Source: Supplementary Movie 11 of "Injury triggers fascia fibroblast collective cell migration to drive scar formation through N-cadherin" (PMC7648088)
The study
The authors film fibroblasts in deep skin wounds of mice and in cultured skin-fascia explants, and test what the cell-cell adhesion molecule N-cadherin does in their movement and in scarring. The explants are 2-mm full-thickness discs of newborn mouse back skin (epidermis, dermis, panniculus carnosus muscle and fascia), cultured fascia side up.

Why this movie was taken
It is the drug-treated counterpart of a movie of an untreated explant. The explant (En1Cre;R26LSL-H2B-mCherry) was treated with 500 µg/ml Exherin, a synthetic peptide that inhibits N-cadherin. Red is H2B-mCherry in the nuclei of cells with a history of Engrailed-1 expression (the fibroblast lineage studied, EPFs); other cells are unlabelled. Single panel, live multi-photon imaging. The caption gives 72-96 h of culture, but the printed clock runs from 0:00:00 to 13:44:43. The methods give z-stacks every 15 min; the 42 frames are about 20 min apart by the clock. The scale bar has no printed value.

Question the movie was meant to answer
How, if at all, do the labelled nuclei move and change their distribution in the explant while N-cadherin is inhibited?

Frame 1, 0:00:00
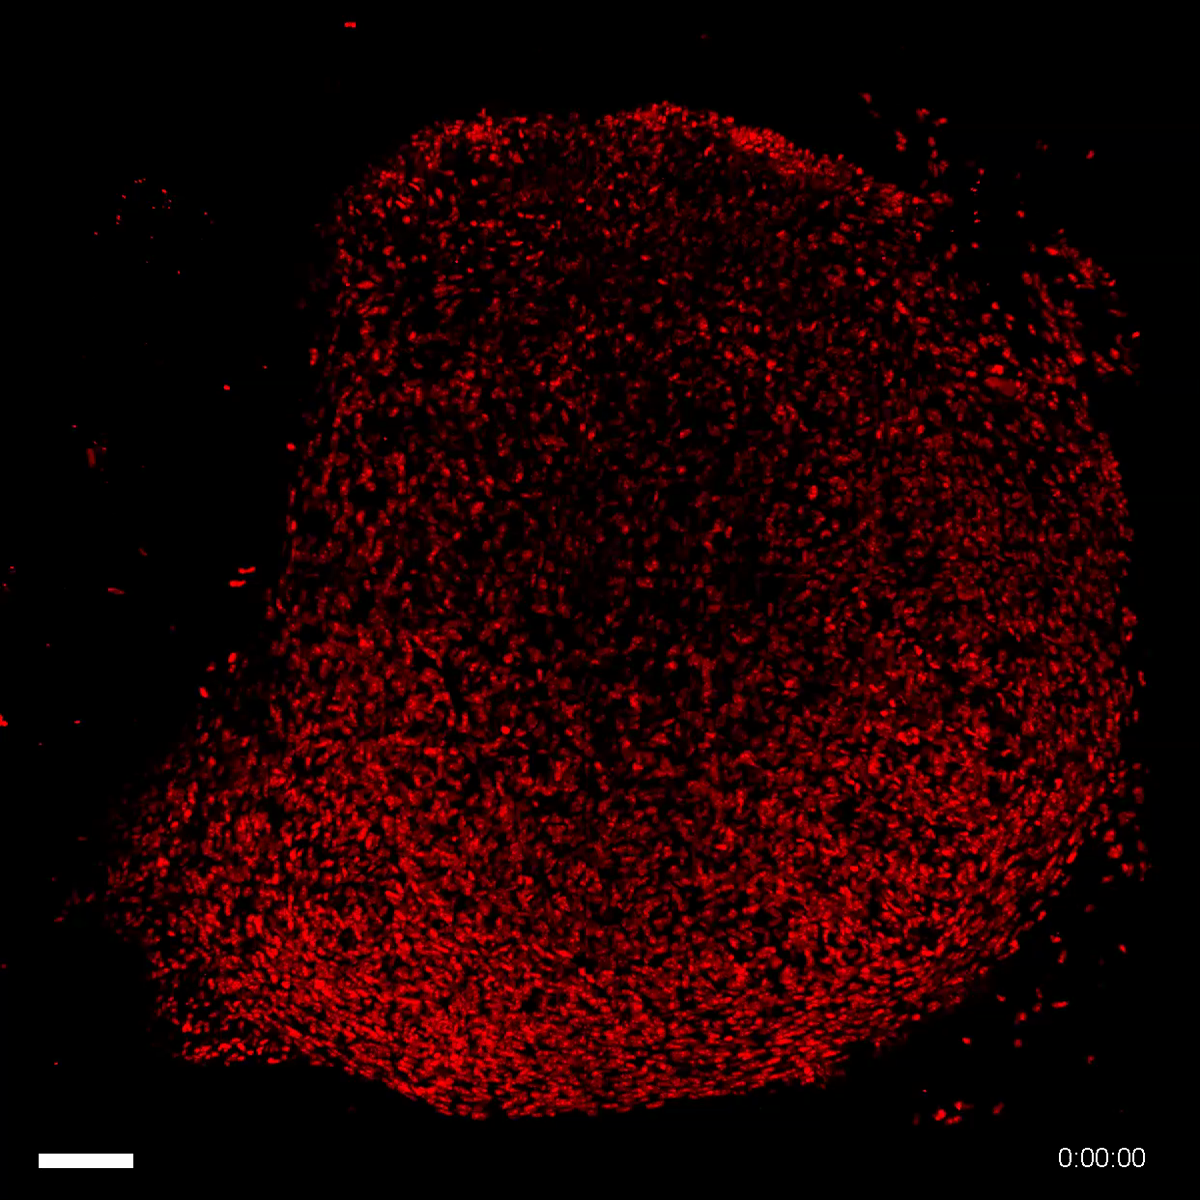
This disc of newborn mouse back skin lies fascia side up, so the imaging looks into the loose connective tissue beneath the skin muscle, which in mice is a major source of scar-forming fibroblasts. H2B-mCherry marks the nuclei of Engrailed-1-lineage fibroblasts (EPFs), while the matrix, vessels, immune cells and muscle around them are unseen. After deep injury, fascial fibroblasts are known to move into wounds and bring matrix with them. N-cadherin binds its counterpart on a neighbouring cell and links through catenins to actin, so it could let fibroblasts pull on one another and travel as a group. Exherin inhibits that adhesion, and the experiment asks whether EPFs still move together and gather without it.

At the start, by the caption already after days in culture, the EPFs form a nearly continuous population across the disc. They are densest in a broad zone along one margin, where elongated nuclei tend to lie parallel to the edge, suggesting cells aligned by tension or matrix. Toward the centre, nuclei are sparser and more variously oriented, though greater depth could also dim them there. A small dense patch sits at the opposite margin, and a few nuclei lie outside the tissue. Whether any of these cells are migrating cannot be told yet.

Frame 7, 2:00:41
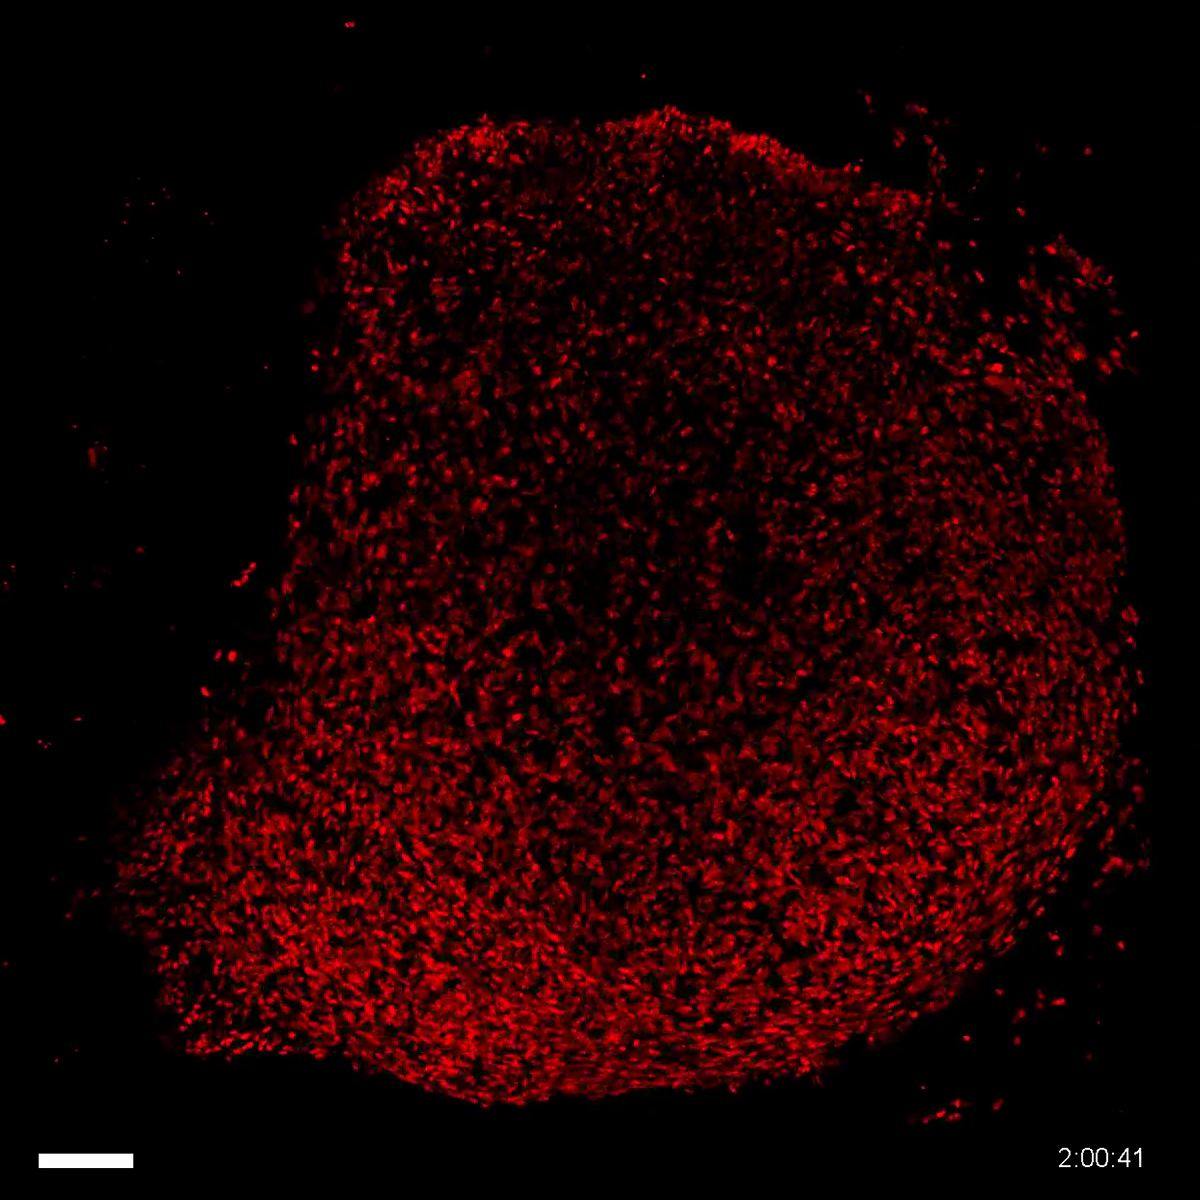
The EPFs of the corner and the dense marginal zone move inward together as a sheet. Nuclei beside the corner head inward along the margin, and those at the middle of the margin head straight away from the edge. Within this sector about nine in ten nuclei share an inward course and cover about a fifth of the scale bar in these two hours, fastest in the first. The far rim and the opposite margin barely move, and isolated nuclei outside shift only slightly, so this is not stage drift. Neighbours mostly travel side by side, which makes this coordinated displacement and not mainly individual wandering.

The dense margin itself retreats by roughly a tenth of the scale bar. Fascial EPFs are known to drag matrix with them as they migrate [PMC10461395], so cells and matrix are probably moving as one contracting layer; with only nuclei labelled, active crawling and passive carriage cannot be separated. Integrin and actomyosin pulling could drive this with N-cadherin inhibited, or the block may be incomplete. No compact new cluster has formed.

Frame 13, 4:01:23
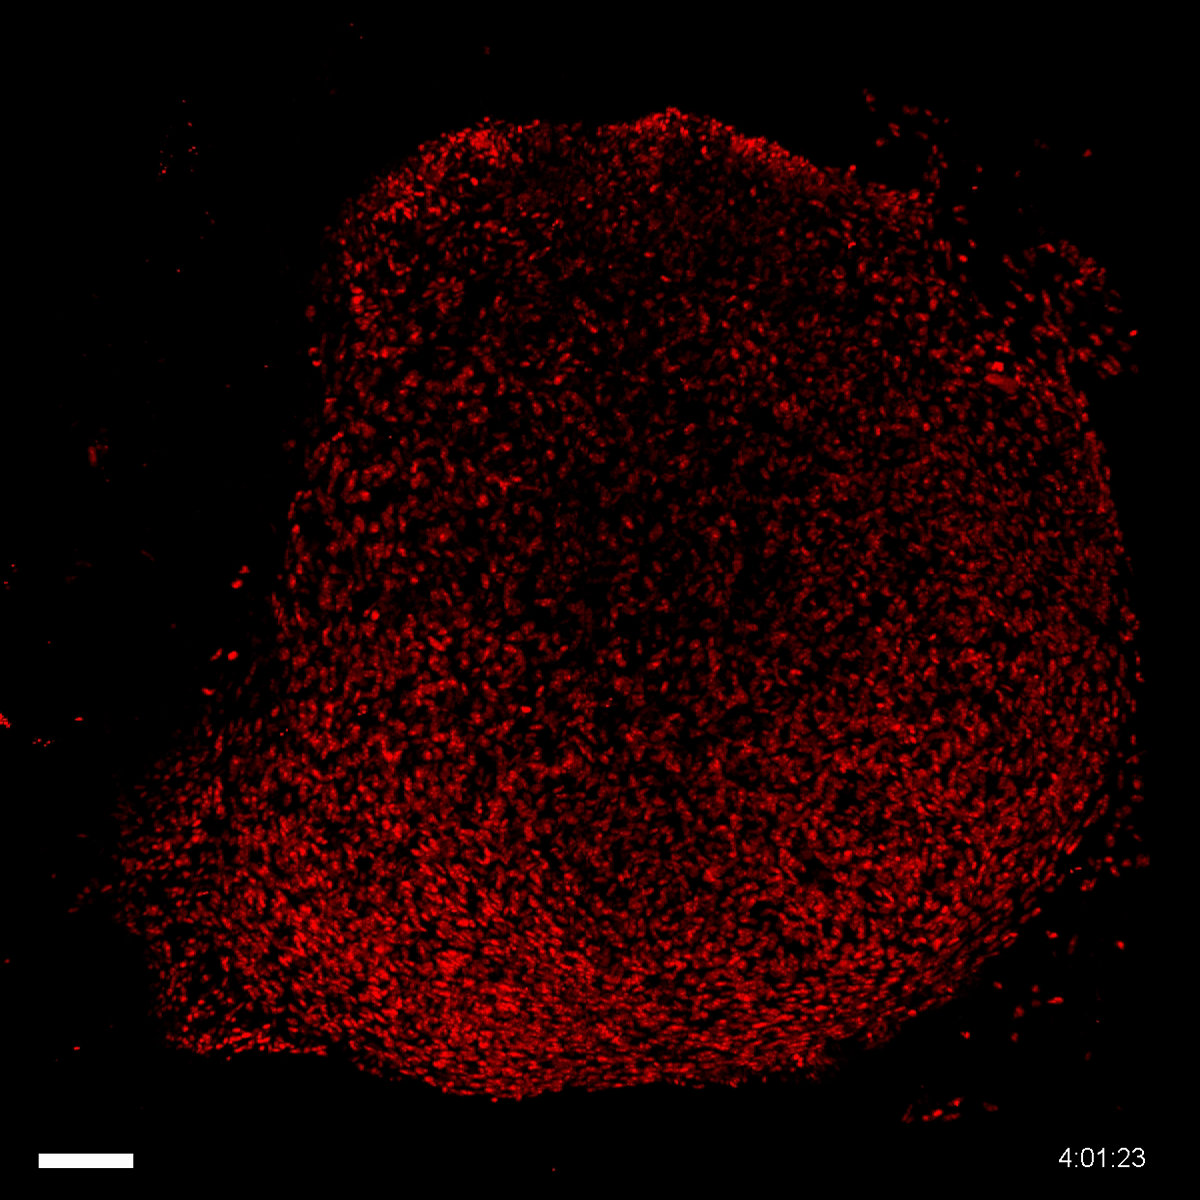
The EPFs keep moving inward from the corner and the dense margin, but at about half the earlier pace. Nuclei in that sector cover roughly a tenth of the scale bar in these two hours, and most still share one course: inward along the margin on the corner side, away from the edge at its middle. The tissue margin there draws in by less than a tenth of the scale bar. The flow is slow enough for the overall distribution to look almost unchanged, and no separate cluster appears. The gaps among the central nuclei look more evenly filled at the end, but all nuclei are suddenly sharper at that time point, so this is image quality and not cells arriving.

Local order persists. Nuclei lie along the edge at the margin and share an oblique direction in the neighbouring part of the dense zone. Fibroblasts elsewhere align along matrix fibres through integrins, which probably remains possible with N-cadherin inhibited. Here alignment goes together with directed travel, so neighbours are still mechanically linked, through shared matrix, remaining cell contacts, or both. The slowing could mean rising resistance from the matrix or weakening pull.

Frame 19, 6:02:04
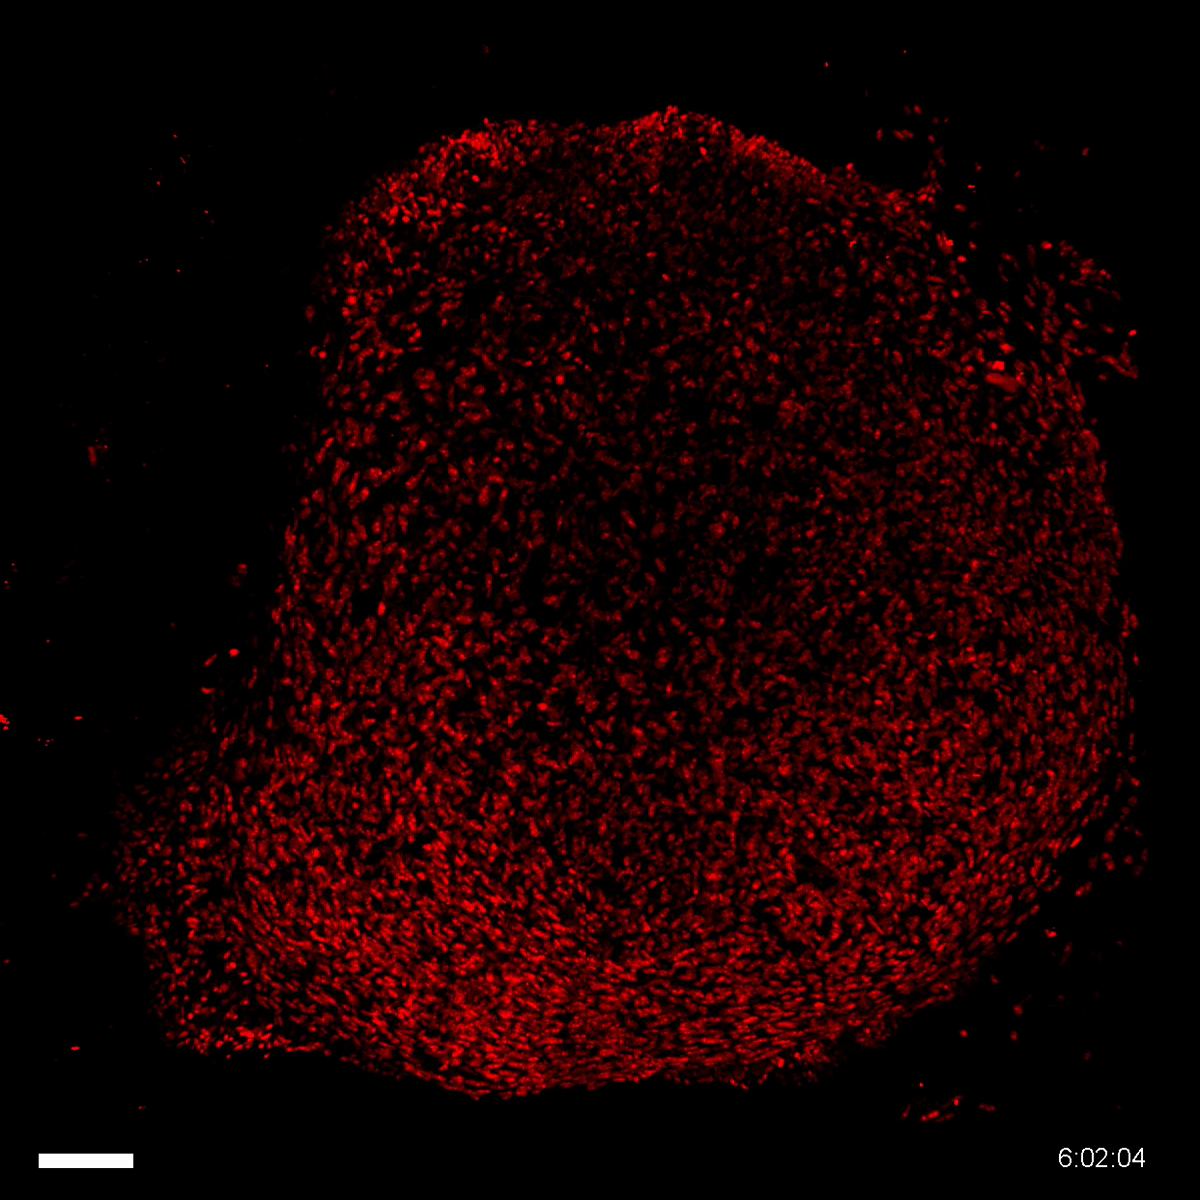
The EPFs draw away from the corner tip as their inward movement continues. The tip itself hardly moves, while nuclei on its inner side travel inward by about a tenth of the scale bar over these two hours. Between them, mostly in the second hour, the nuclei thin out, and on the inner side a curved band of elongated, parallel nuclei sweeps round into the edge-aligned cells of the margin. The tissue is therefore being pulled against an anchored corner, with cells and matrix probably lining up along the tension. Actomyosin pulling through integrins could do this with N-cadherin inhibited, although incomplete block or other cadherins could also contribute, and some of the thinning may be tissue leaving the imaged depth.

This is collective change, but it is one-sided: nuclei from the corner side converge on the middle of the dense margin, while the far rim stays nearly still and the middle of the disc moves only slightly. The sector between corner and margin has narrowed modestly since the start, yet no compact cluster has separated from it. The centre is no fuller than before.

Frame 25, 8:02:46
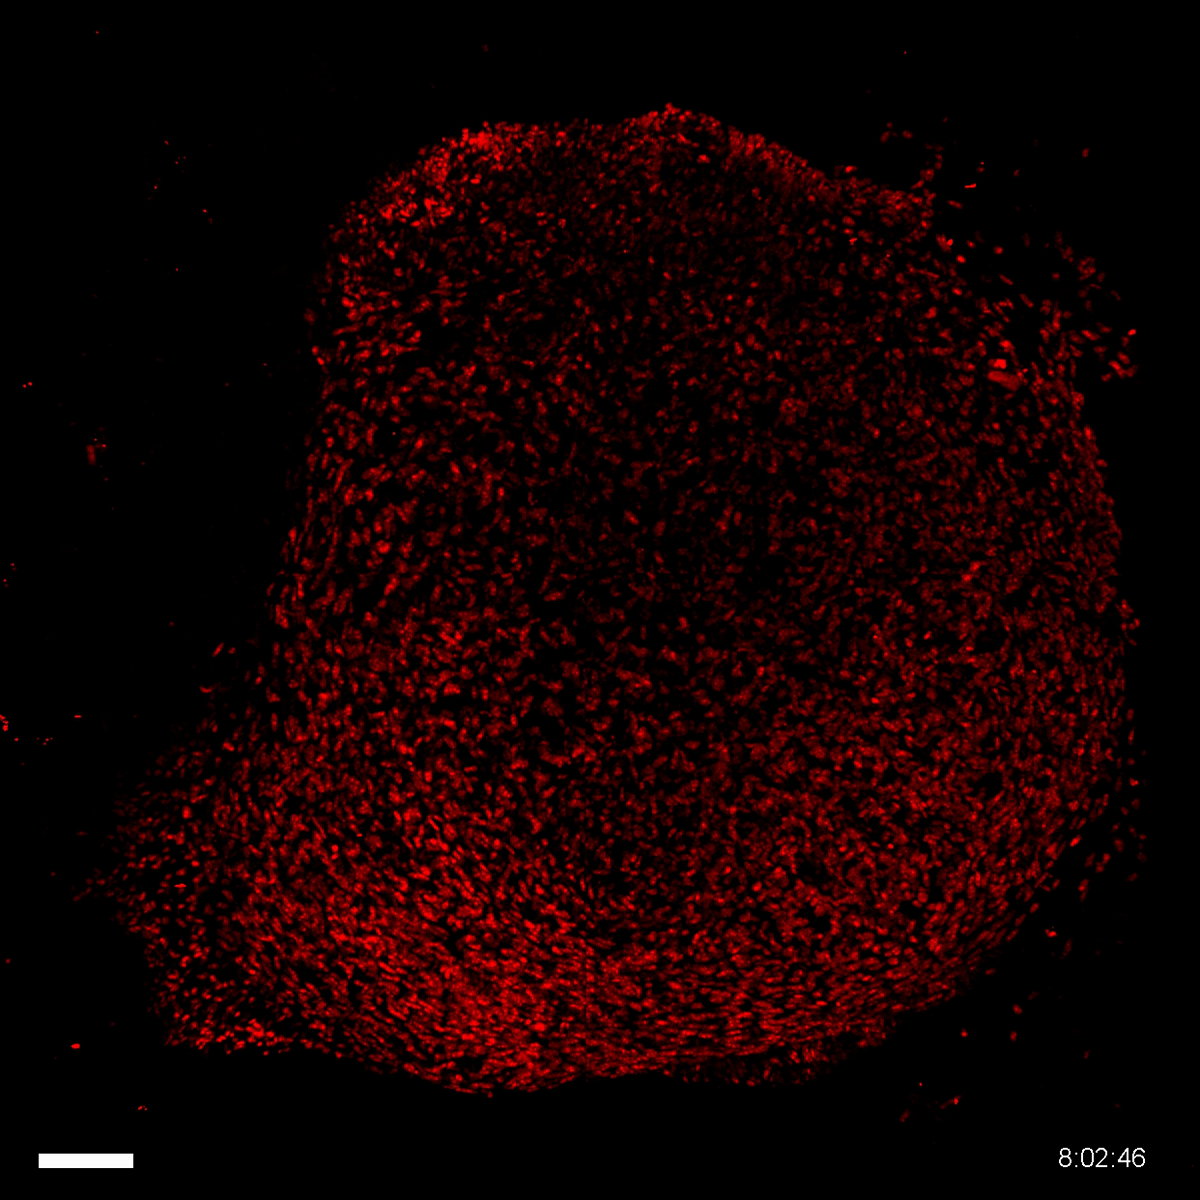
The EPFs continue to converge on the middle of the dense margin, now at their slowest pace so far. Nuclei inside the corner still travel inward, a little under a tenth of the scale bar in these two hours, while nuclei farther along the margin edge toward the same place from the other side. The main concentration becomes tighter. The curved band of parallel nuclei beside the tip becomes looser and its inner border less distinct, but its cells have not spread back: their movement remains inward, and the small nuclei now seen in the thinned area were probably left behind or revealed as the layer withdrew.

Along the dense margin, edge-parallel nuclei remain tightly aligned, and part of that rim now lies slightly inside a looser fringe of nuclei. This fits a layer sliding inward over cells that stay at the edge, probably by integrin-based pulling on matrix. Farther along the disc, a small nucleus-poor gap stays nearly in place, which shows that the flow does not reach that side. After eight hours the EPFs still gather locally, slowly and from one side, without tissue-wide convergence.

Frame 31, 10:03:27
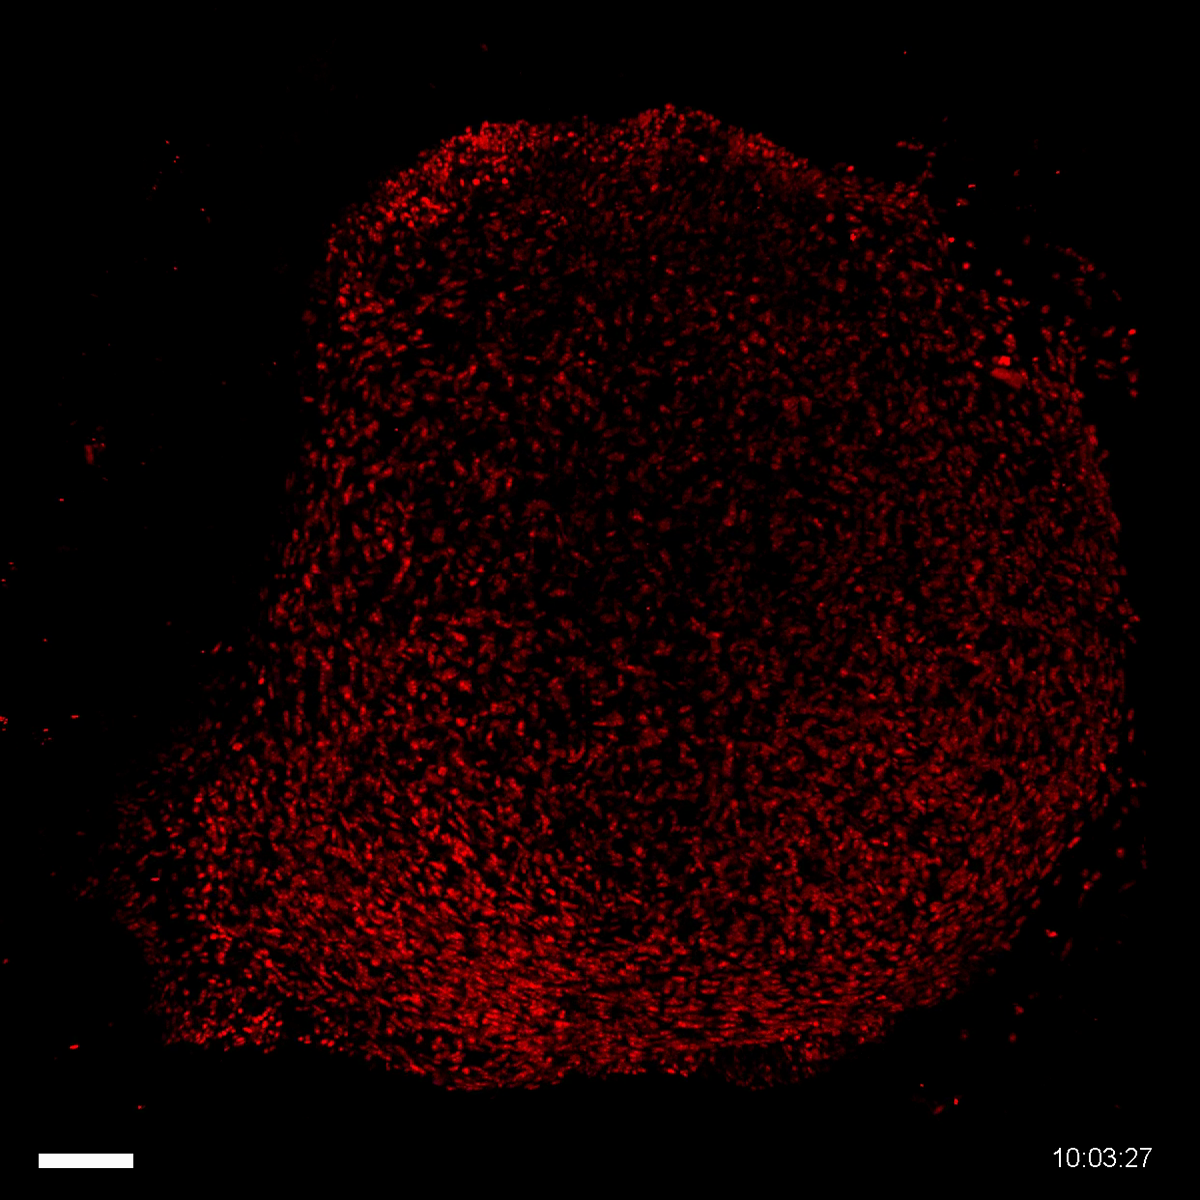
The EPF layer speeds up and pulls away from the corner. From about 8:20 the nuclei inside the corner move inward roughly twice as fast as in the previous two hours, quickest around 8:43-9:03, and cover almost a quarter of the scale bar by 10:03. The cells along the tip do not follow. A nucleus-poor gap opens between them and the dense zone, and small holes appear between the moving layer and a strand of nuclei left at the margin. The patch that stays near the tip changes from a thin row to a broader scatter of small, rounded nuclei. These cells have probably lost the line of tension that stretched their neighbours; they may also be dying or seen end-on.

The corner-facing flank of the dense zone thins because its cells travel toward the middle of the margin, where the main concentration is now clearly narrower than at the start. This is local gathering fed by directed movement. A sudden gain in speed as a gap opens suggests that an anchoring attachment gave way, and weakened N-cadherin adhesion could favour such a break, but neither is reported by nuclei alone. Edge-parallel and oblique alignment persist.

